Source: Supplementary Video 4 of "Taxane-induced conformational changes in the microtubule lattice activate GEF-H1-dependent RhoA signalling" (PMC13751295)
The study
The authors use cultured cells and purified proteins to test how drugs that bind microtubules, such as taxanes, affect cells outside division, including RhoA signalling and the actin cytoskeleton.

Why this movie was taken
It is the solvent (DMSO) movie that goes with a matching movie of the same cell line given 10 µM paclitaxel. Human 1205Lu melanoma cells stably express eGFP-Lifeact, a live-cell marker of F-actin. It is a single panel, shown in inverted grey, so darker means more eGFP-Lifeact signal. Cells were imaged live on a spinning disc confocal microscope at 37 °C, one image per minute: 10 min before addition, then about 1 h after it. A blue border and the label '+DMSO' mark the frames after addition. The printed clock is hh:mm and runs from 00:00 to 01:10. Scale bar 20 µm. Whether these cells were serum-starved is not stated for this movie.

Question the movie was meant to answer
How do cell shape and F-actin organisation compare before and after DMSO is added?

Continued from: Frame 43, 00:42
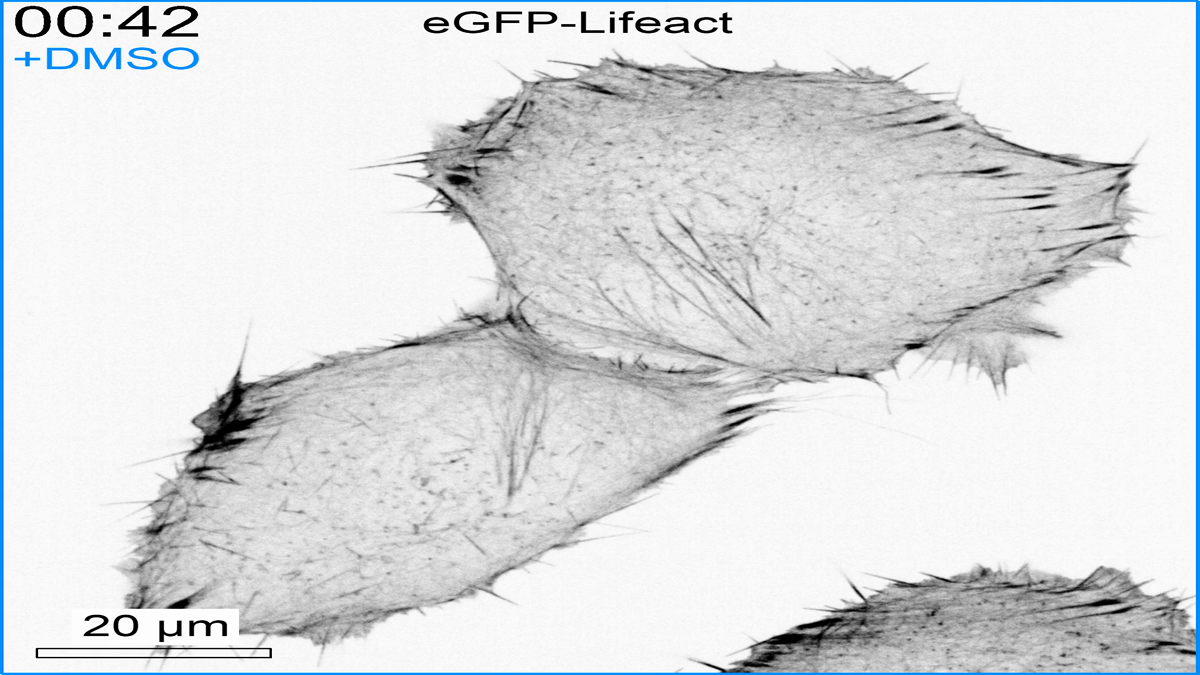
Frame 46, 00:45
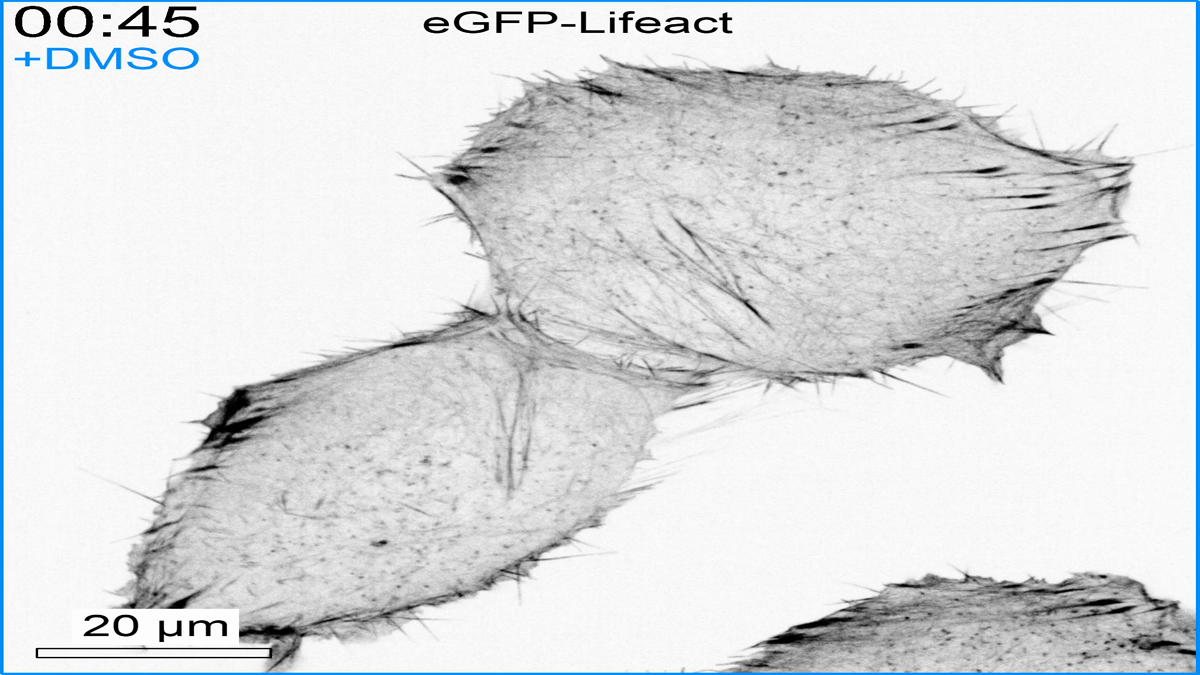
The lower cell loses the anchored corner it had held beside the rebuilt junction since about 00:21. The thick F-actin bundles there are intact at 00:43 and splay and thin at 00:44; by 00:45 they are gone except for one thin bundle next to the junction. The margin recoils by roughly 9 µm, most of it in the last minute, leaving a rounded edge and faint retraction fibres. Bundle weakening followed by a fast recoil suggests that the adhesions gave way under stored myosin tension, though bundle disassembly may have come first. The cells still touch along a narrower strip. At its far end, the lower cell pushes out a small sheet by 00:45.

The upper cell consolidates its new fan. The sheet fills in at 00:43, then draws into points joined by a concave edge, with F-actin thickening inside, probably on new adhesions. Its opposite corner loses its ruffles, and spikes extend from its margin near the contact.

The upper cell's internal bundles keep converging on their contact-side end and did not collapse when the neighbour recoiled, so they probably hold their own anchorage. The lower fan remains a few thin bundles. Thirty-five minutes into DMSO, even this large retraction stays local, without general stress-fibre gain.

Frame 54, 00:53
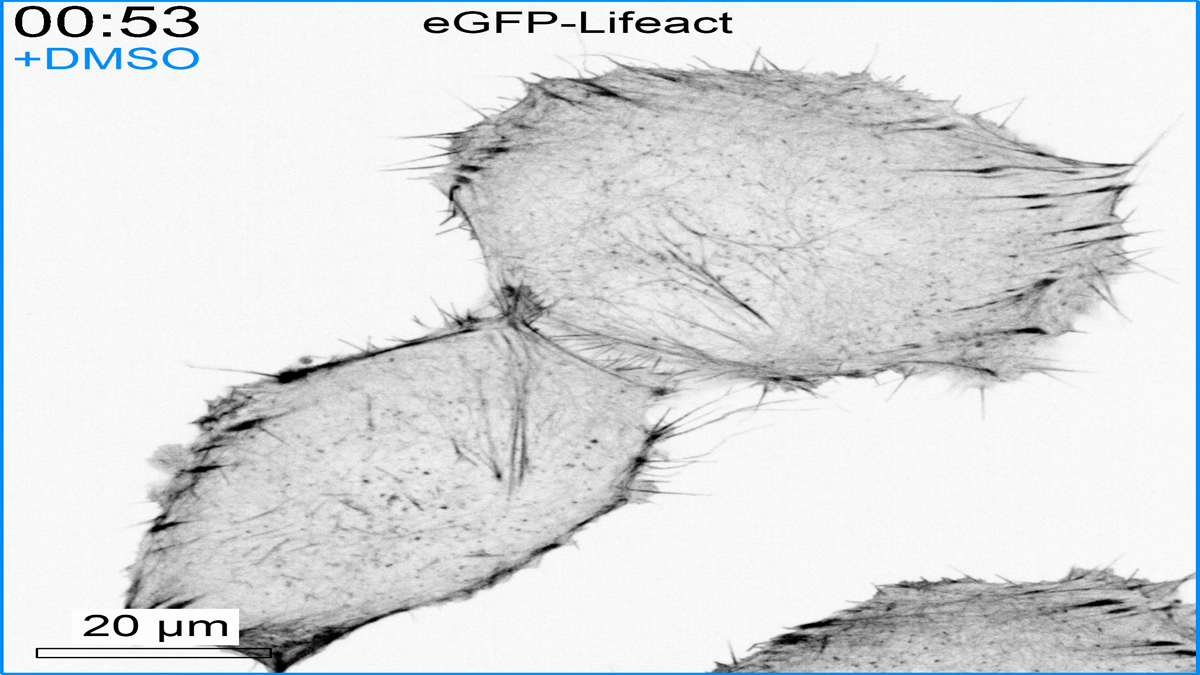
The lower cell strengthens F-actin along its margins, while the upper cell dismantles the points of its recent fan. In the lower cell, the dense shoulder patch disperses by 00:49 and a compact F-actin focus appears nearby at 00:52, at the end of a cable running to the contact. Its far-end sheet gathers into a pointed corner beside a smooth, actin-lined edge, and bundles and spikes return to the margin that recoiled by 00:45. Myosin-driven alignment between new adhesions probably explains this. Retraction fibres still tether that margin toward the upper cell.

At the contact's concave end, a spiky burst starts small at 00:52 and is dense at 00:53. This is the site of the 00:30–00:37 burst, suggesting a recurrent actin-assembly site, though ownership remains uncertain.

The upper cell's fan keeps its points until 00:50, then becomes a ragged, ruffled margin, so its consolidation was temporary. Its opposite corner spreads a sheet at 00:48–00:49 that becomes spiky.

Forty-three minutes into DMSO, the upper cell's internal bundles are fewer and still densest near the contact, and the lower fan is down to two or three narrow bundles. Both cells stay spread, without general stress-fibre gain.

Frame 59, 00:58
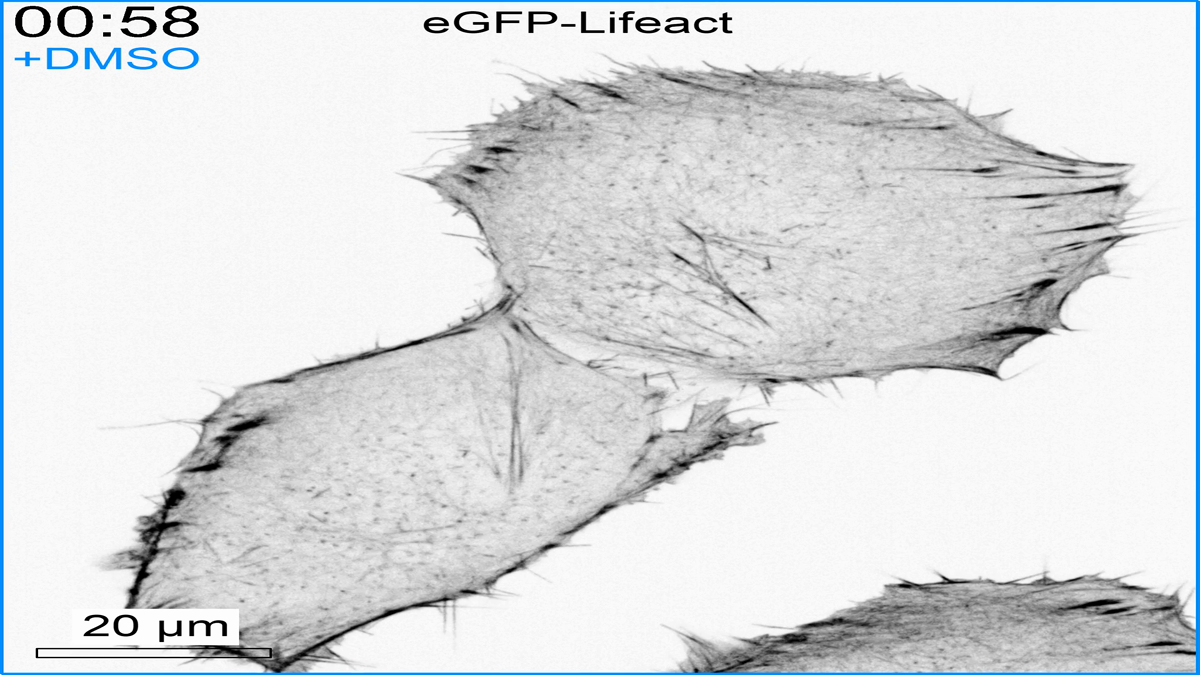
The lower cell protrudes again beside the rebuilt junction, where its anchored corner collapsed by 00:45. A small ruffle at 00:54 becomes a sheet that advances 3–4 µm/min until 00:56, then slows, ending more than 10 µm beyond the old margin. Arp2/3-driven branching probably pushes its front; F-actin thickening along its outer side, continuous with the cell's marginal cable, suggests tensed bundling is following. The neighbouring contact thins to a few fragments and may have opened.

The lower cell's outer margin also carries a passing wave of assembly. F-actin gathers at the shoulder at 00:55–00:56, and by 00:58 dense actin lines the edge below it toward the far end. This could be one travelling activity or separate ruffles in succession.

At the contact's concave end, the second actin burst radiates widest at 00:54 and is nearly gone by 00:57, leaving cables that converge on the corner. It is smaller and briefer than the first, but supports recurrent assembly there.

The upper cell draws its ragged fan margin back into F-actin-rich points joined by concave edges by 00:55, so the loss of consolidation I noted was itself temporary. Its internal bundles have lost their old apices, and the lower fan is a close pair. Forty-eight minutes into DMSO, both cells remain spread, without general stress-fibre gain.

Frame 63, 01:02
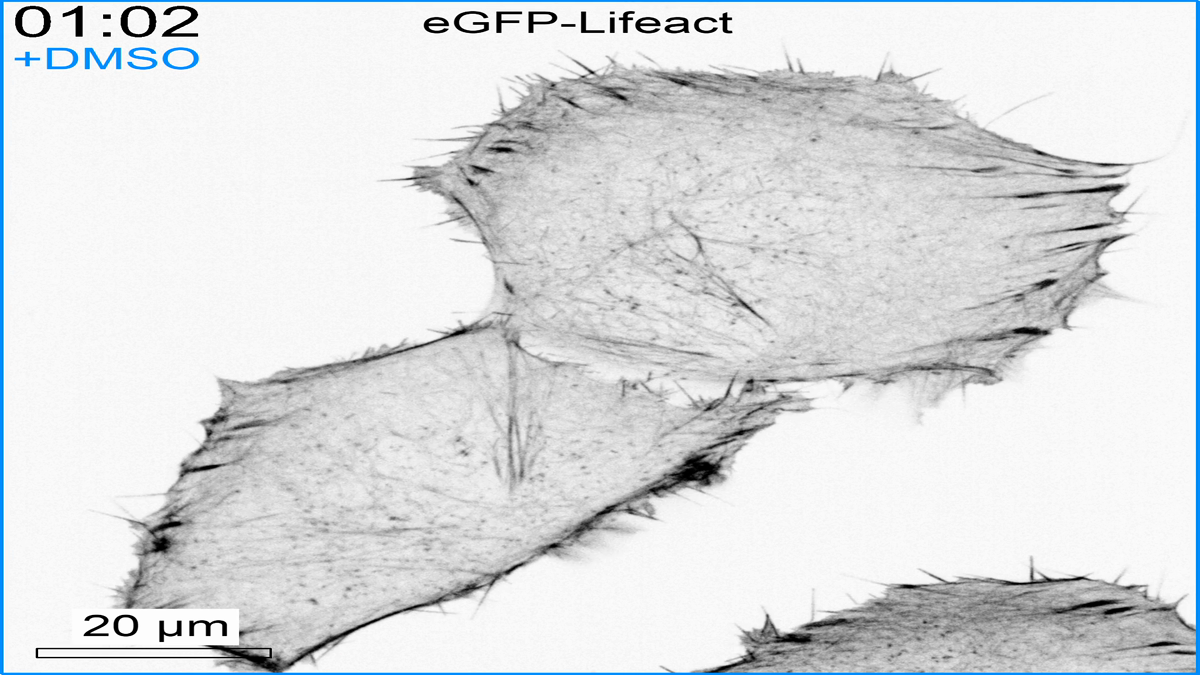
The lower cell fills in its new protrusion and carries it up to its neighbour, closing the gap I thought might have opened. Its tip hardly moves until 01:00, then advances 3–5 µm by 01:02, while spiky ruffles spread across the notch between protrusion and cell body. Spikes now reach the upper cell's margin, so contact is probably re-forming, though overlap would look the same. Along the outer side, parallel F-actin bundles give way to a dense focus by 01:02. This probably reflects ruffling or folding as much as tensed bundling. Ruffles also rise along the adjoining margin.

At the contact's concave end, the converging cables disperse and a faint thin sheet spans the corner. The upper cell's fan keeps its points until 01:00, then ruffles and loses them again. On the lower cell's outer margin, the actin that passed along from the shoulder condenses into a clump about midway to the far end, peaks around 01:00 and shrinks, while the shoulder itself thins.

The upper cell's internal bundles dwindle to one main bundle, densest near the contact, with thin fibres; the lower fan stays narrow. Fifty-two minutes into DMSO, neither cell shows overall contraction or general stress-fibre gain.

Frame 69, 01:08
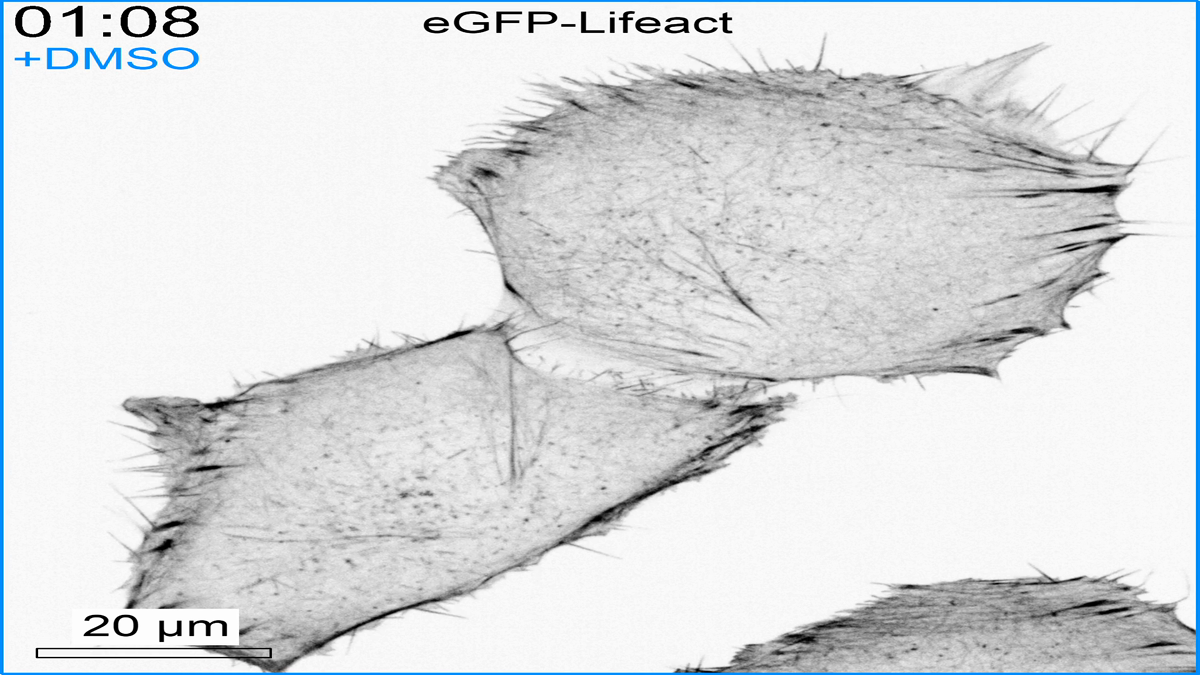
The lower cell opens a new protrusion at its outer shoulder. The corner ruffles and turns spiky from 01:03 to 01:05, a cluster of spikes shoots out at 01:06, and a sheet fills in around it, partly leaving focus at 01:07. By 01:08 it reaches roughly 8 µm beyond the 01:02 corner, with an F-actin-lined upper edge. Filopodial bundles probably lead and Arp2/3-branched actin fills between them.

Beside the rebuilt junction, this cell's dense focus throws out long spikes at 01:04, which are mostly gone by 01:05, leaving parallel bundles along the margin. That supports ruffling at 01:02, then tensed realignment. The tip stays close to the upper cell, and the pale strip along the older contact persists.

The upper cell smooths its former fan margin into points joined by concave edges. Beside its free tip, small ruffles from 01:06 give way to a large ribbed sheet at 01:08.

The internal fans are now remnants: one main bundle in the upper cell and a close cluster in the lower. A few thin fibres lie across the lower cell's far half, too sparse to count as a contractile array. Fifty-eight minutes into DMSO, the cells still protrude vigorously, without overall contraction or general stress-fibre gain.

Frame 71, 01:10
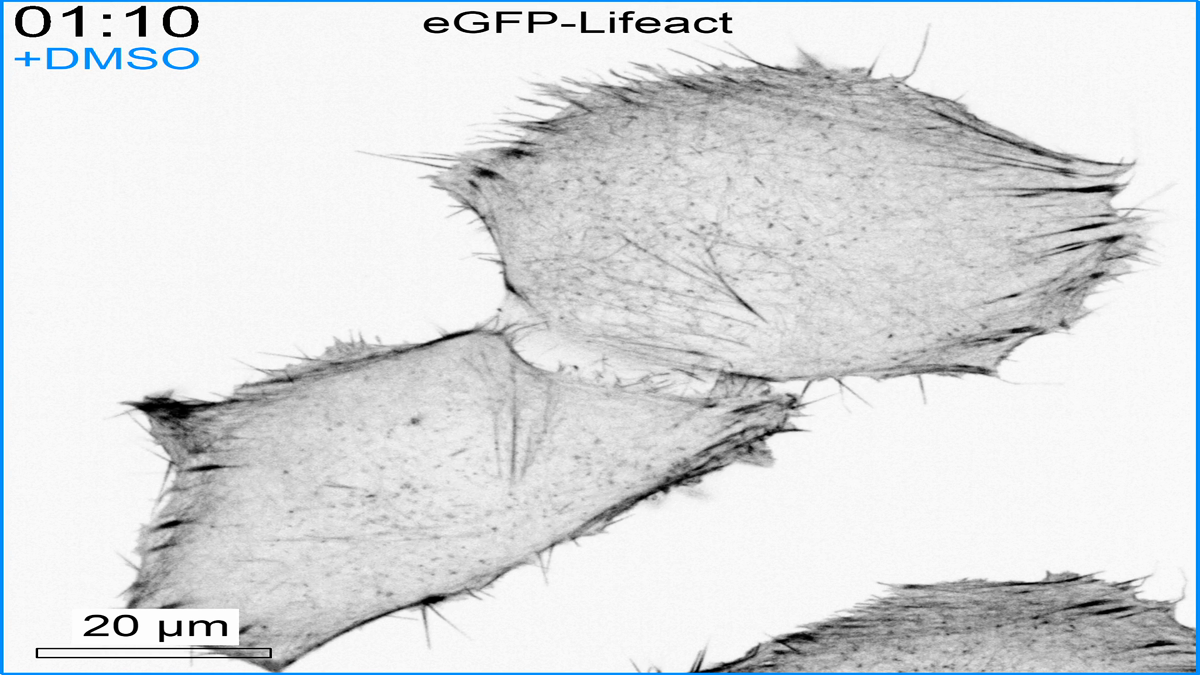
The upper cell loses the ribbed sheet beside its free tip within a minute of its 01:08 peak. By 01:09 only a faint, out-of-focus remnant is left, and by 01:10 F-actin bundles line a smooth concave edge. The sheet probably never adhered and folded back as a ruffle, leaving tensed bundles to set the margin. Next to it, small sheets and spikes partly fill the tip's concave edge.

In the lower cell, the shoulder protrusion condenses into a dense F-actin clump at a pointed corner, probably by myosin-driven compaction. Its tip beside the rebuilt junction throws out two flaps at 01:09, which are replaced at 01:10 by spikes, a smaller ruffle and a fan-like sheet reaching the upper cell.

After an hour in DMSO, both paired cells remain as spread as before addition, with a sparse interior and the same kind of edge remodelling. Their internal fans have not survived intact: bundles cover roughly half as much of the upper fan's region as at the start and about a third of the lower's. In these two cells, solvent is followed by no sustained contraction or general stress-fibre gain, giving the baseline for paclitaxel; RhoA itself was not measured.

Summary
These 1205Lu cells stay spread while local actin assembly pushes edges out and, probably, myosin tension on adhesions bundles and withdraws them. Only F-actin is labelled, so adhesion, myosin and Arp2/3 roles are inferred. Edges and the contact were already remodelling before DMSO (00:00–00:10), when the upper cell lost an anchored corner and the lower cell took over that ground. The lower cell then built a protrusion (00:11–00:14), lost it (00:16–00:18) and re-anchored by 00:21. The cells rebuilt contact there around 00:24, the lower cell's anchored corner recoiled by 00:45, and it protruded again from 00:54, reaching its neighbour by 01:02. Large actin bursts rose at the contact's other end at 00:30–00:37 and 00:52–00:57, and actin spread along the lower cell's outer margin at 00:55–01:00. The upper cell repeatedly spread and lost sheets, including a large one at 01:08. The pale gap along the contact widened overall, leaving the cells joined mainly at its ends. Both internal fans thinned, and the upper one was rearranged.

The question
Both paired cells remain spread and flat after DMSO, with F-actin in short marginal bundles, cortical arcs, spikes and a fine interior meshwork, as before. The area they cover changes by only about 5%, upward. Outlines do change: the lower cell becomes more angular and the contact gap widens (00:00 versus 01:10). These changes build up through local, unsynchronised events like those before addition. No abrupt change in the cells follows addition (00:11–00:17), and there is no sustained contraction or general stress-fibre gain; internal bundles decline. In the matching paclitaxel movie, by contrast, one cell collapses at 00:13–00:14 and its neighbour at 00:15–00:16, both blebbing. Solvent alone therefore does not account for that collapse. The movie answers clearly for these two cells, but only partly in general: the baseline is ten minutes, the third cell is mostly out of view and RhoA was not measured.

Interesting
First, the internal fans lose bundles (to roughly half the starting cover in the upper cell's fan region and a third in the lower's), and the upper one changes its geometry. Its bundles converge away from the contact until about 00:28; the outer one is equally dense at both ends around 00:32–00:36 and densest near the contact by 00:42–00:45. This follows the rebuilding of the junction, so anchorage may have moved toward it. The change is clear; the cause is a guess. Imaging paxillin with Lifeact, plus z-stacks, would test it.

Second, F-actin keeps assembling at the contact's concave end: large bursts at 00:30–00:37 and 00:52–00:57, and smaller spiky clusters at 00:12–00:16 and 00:19–00:22. F-actin was also dense there at 00:02–00:03, before DMSO. This may be a recurrent, perhaps contact-driven, assembly site, but the timing is irregular and ownership uncertain. Differently labelled cells, longer imaging and Arp2/3 inhibition would test it.

Third, the lower cell's end beside its neighbour repeatedly protrudes, bundles and collapses (00:11–00:18, 00:43–00:45, then regrowth). Both recoils cover about 7–9 µm, mostly within a minute, as expected if adhesions fail under tension. I am fairly confident of the sequence, less of the mechanism. Paxillin imaging, traction force microscopy and mild ROCK inhibition would test it.

